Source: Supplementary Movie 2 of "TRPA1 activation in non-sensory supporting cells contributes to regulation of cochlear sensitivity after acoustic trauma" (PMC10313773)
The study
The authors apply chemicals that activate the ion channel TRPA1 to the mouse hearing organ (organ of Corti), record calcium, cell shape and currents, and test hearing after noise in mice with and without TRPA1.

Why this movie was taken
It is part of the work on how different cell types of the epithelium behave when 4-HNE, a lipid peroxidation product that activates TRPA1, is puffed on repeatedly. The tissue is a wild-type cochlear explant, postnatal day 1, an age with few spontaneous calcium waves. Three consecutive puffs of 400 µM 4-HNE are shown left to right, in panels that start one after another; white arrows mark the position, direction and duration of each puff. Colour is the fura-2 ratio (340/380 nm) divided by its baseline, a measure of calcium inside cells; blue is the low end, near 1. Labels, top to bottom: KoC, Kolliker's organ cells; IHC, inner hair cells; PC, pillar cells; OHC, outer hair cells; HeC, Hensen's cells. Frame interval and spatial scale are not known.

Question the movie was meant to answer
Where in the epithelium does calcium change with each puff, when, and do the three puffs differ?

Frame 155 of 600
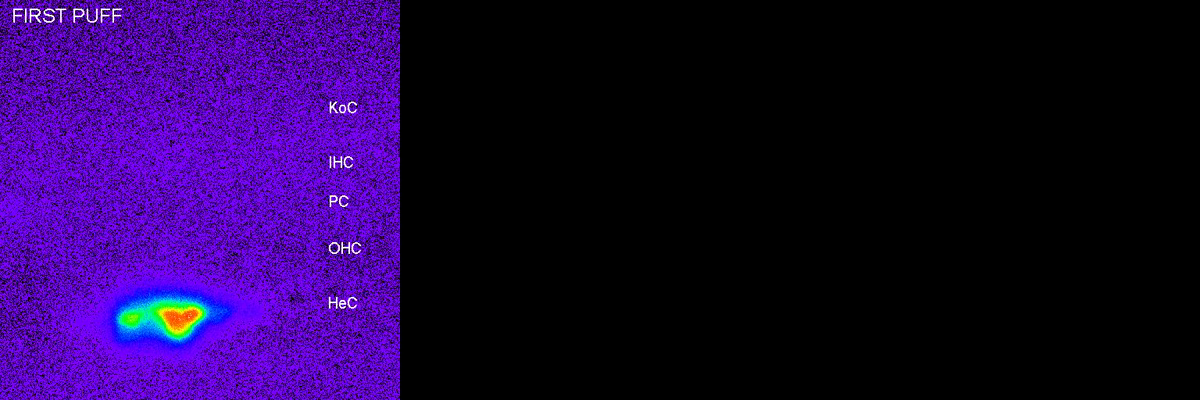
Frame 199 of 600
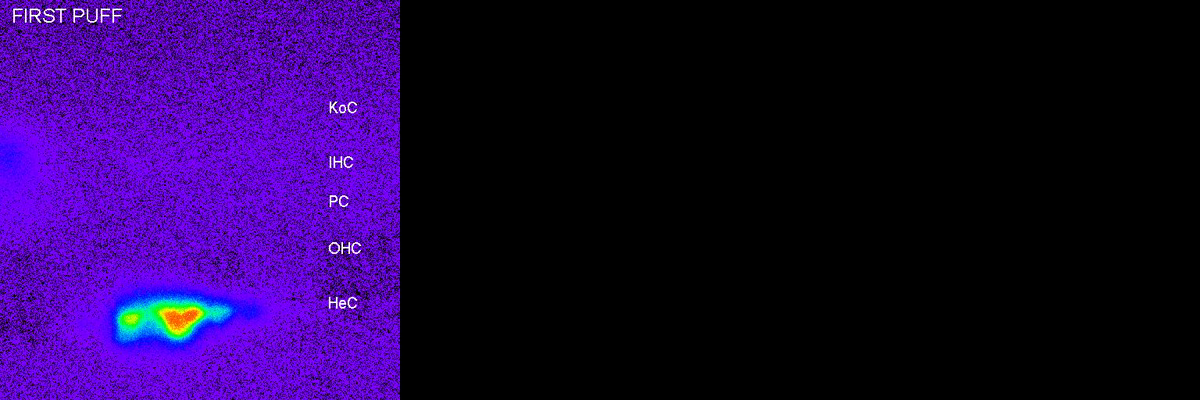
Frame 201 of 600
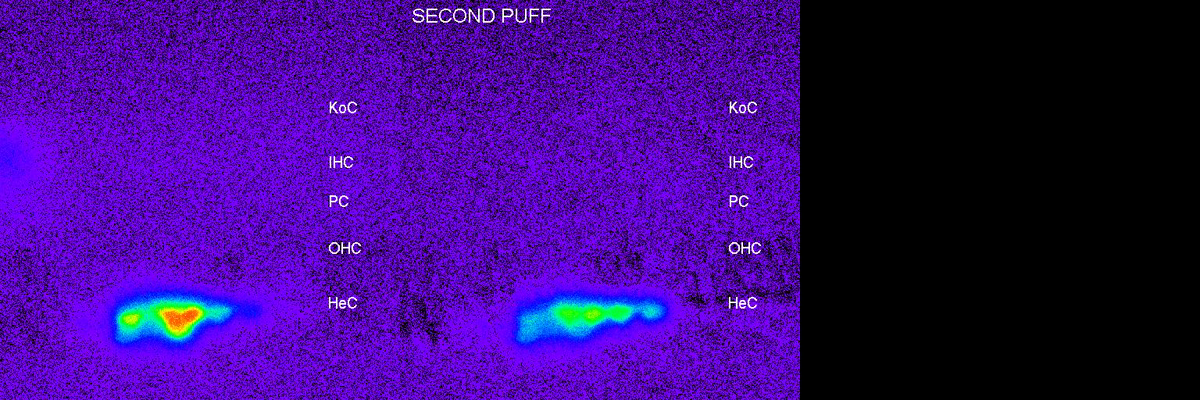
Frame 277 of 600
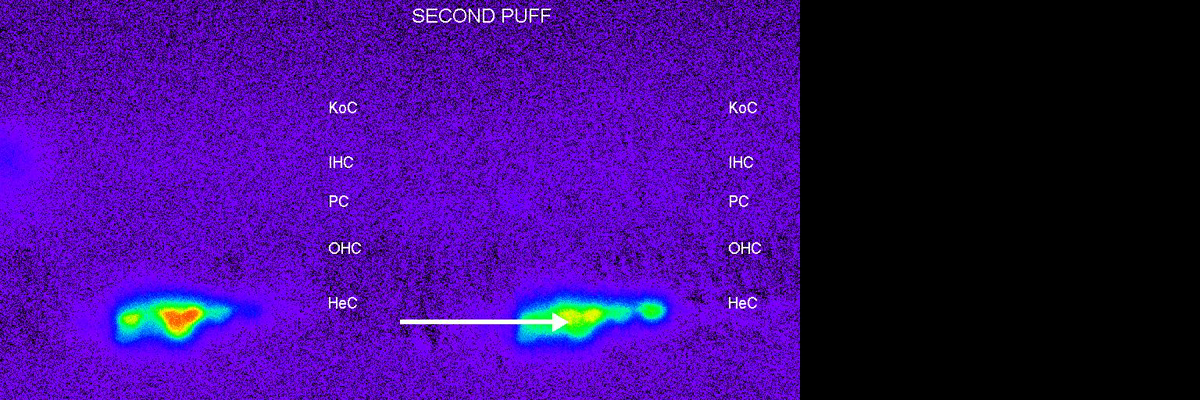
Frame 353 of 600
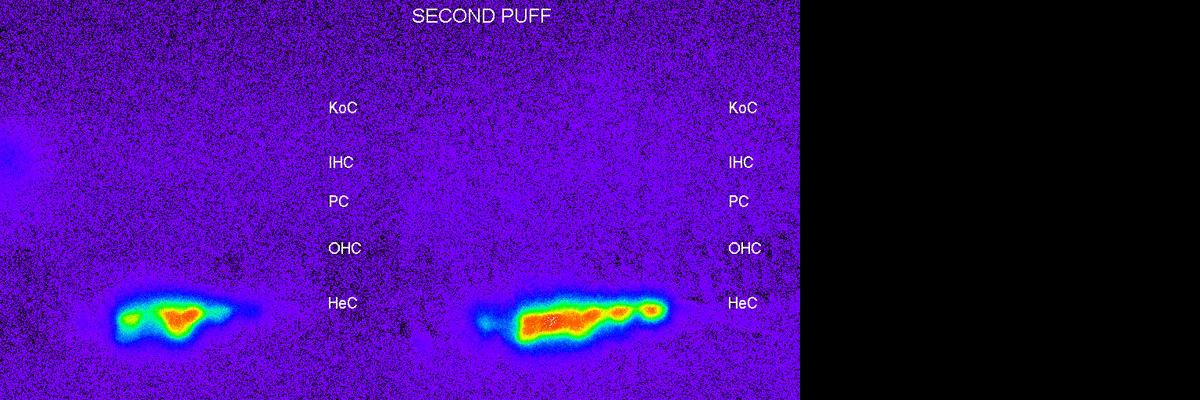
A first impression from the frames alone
One pillar-row spot switches on in all three trials at the same place, like a pacemaker cell. Seen: a weak, compact rise appears at apparently the same position along and across the epithelium at about 108-133, again at about 217-239 and 266-287, again from about 410 (before the third arrow), and once more in the band left after the wave (clear at 564). The notes describe pillar-row foci in each trial but do not say that this one recurs in place. Inference: one cell or small cluster is repeatedly excitable, either intrinsically or because it senses ATP from the Hensen's cells especially well. It lies near, but not on, the wave's ignition site. Its onset near or before puffs two and three argues against direct activation by each jet.

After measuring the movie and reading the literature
Recurring spot looks like inner-hair-cell-row activity
A faint calcium spot does brighten at the same place in all three trials, but it is one of about eight flickering spots along the inner edge of the inner hair cell row, it is no busier than chance allows, and its slow pace resembles activity already known in newborn inner hair cells; neither the cell's identity nor whether the puffs drive it could be tested.

Three tests could not be run: what cell this is, whether it flickers without any puff, and whether it needs TRPA1 or ATP. What follows is from one explant.

The first reader saw something real. A compact spot at about x=112, y=202 brightens in 3 of 3 trials: at frame 121, at 239, 280 and 348, and from about 404 to 440 before the large wave. Pre-wave centroids agree within about a micrometre and the differences are round and one-signed, so drift is not the cause. In trials 2 and 3 the rise begins before the arrow. A stricter peak detector does not score the slow trial-3 rise, so the third recurrence rests on the first detector and the traces.

Two parts of the reading fail. First, the spot is not alone: 23 events occur at 8 of 14 boxes along one line, and none in the same boxes 20 px or more away. The chosen spot has 5 of 24 events; five events, and activity in all three trials, are within what equally active cells give by chance. Second, it is probably not in the pillar row. The labels stand at the far right of a tilted tissue. Fig. 5a shows the same field, and the line runs along the inner edge of the inner hair cell band, as judged by eye. Pillar cells usually take up no fura-2.

At the published 2.2 frames per second, events have half-widths near 10 s and occur about 0.01 times per second per site. Inner hair cells of P1-P3 explants show transients of 13-15 s at 0.008-0.011 Hz. The match is loose: the rate runs from about 0.004 to 0.012 with threshold, and the bases of the events are longer. I infer inner hair cells or the phalangeal cells around them, which wide-field imaging cannot separate.

Whether the row is spontaneous is open. Only 1 of 24 events peaks before a puff, against about 3 expected; events do not cluster at the Hensen's patch. Signals from Hensen's cells could contribute.

A pacemaker role is not supported. The one wave seen from its start begins about 16 um inward, and the spot fired in the first two trials without a wave there.

The passages I read of the source do not describe these spots; its 'hot spots' are wave sites in Kolliker's organ, though Supplementary Fig. 4a shows similar faint spots in another explant. The nearest paper is PMC6262317. The finding is real, but of a kind already known.

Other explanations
1. A pillar cell: about 10%. The row lies on the modiolar edge of the IHC band and pillar cells usually do not load fura-2, but the boundary was read by eye and the movie's own PC label is at a similar height. 
2. A pacemaker starting the Kolliker's wave: under 5%. 1 of 1 fully seen wave starts at about (79,168), about 16 um inward. A was raised before it, but was equally high in 13% of trial 1-2 frames without a wave there. 
3. Evoked or modulated by Hensen's cells (ATP, gap junctions): about 30% as a contributor. For: 1 of 24 events peaks before a puff, and Hensen's calcium is still high before puffs 2 and 3. Against: no clustering at the patch (9 events in 6 boxes near it, 14 in 8 further away). No P2 blocker was used in this trial. 
4. Direct 4-HNE action: about 5%. A's rise precedes arrows 2 and 3, but leftover agonist cannot be excluded. 
5. Drift, focus or fixed-pattern artefact: about 2%. Transient, round, one-signed, confined to one row; single channels not available.

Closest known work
Nearest: PMC6262317 (opened in passages): P1-P7 mouse explants, IHC calcium transients of 10-20 s, P1-P3 rate 0.008-0.011 Hz, duration 13-15 s, fairly regular. Same age and similar pace and row; differs in cell identity (patch-confirmed there, inferred here), dye and absence of 4-HNE. What is left as new: only that such activity is visible in a 4-HNE movie, with no shown link to TRPA1. 
PMC6077211 (opened): IHC transients coupled and uncoupled to supporting-cell waves; single supporting-cell transients about 8.5 s; IHC/phalangeal overlap. 
PMC11695946 (opened): in vivo from P3, about 27% of IHC transients independent of neighbours. 
PMC8455828 (opened): ATP/ACh-evoked transients in inner border and phalangeal cells and IHCs. 
PMC10313773 (source, opened): hot spots are Kolliker's wave sites.

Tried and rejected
Motion artefact: rejected. Uniqueness of A: rejected. Regular IHC lattice: suggestive only, p=0.08-0.15. Trial 2-3 profile match weak (p=0.097). Rate match to IHC literature: not robust to threshold. Puff-independence of the whole row: not supported, 1 of 24 events before a puff. Clustering of events at the Hensen's patch: not seen. Prominence detector for 3-of-3 recurrence: negative at every threshold. Movie 1: a rougher scalar dominated by Hensen's signal, not used as support. Searches for pillar-cell transients and TRPA1 with IHC activity found nothing closer in the indexed open literature.

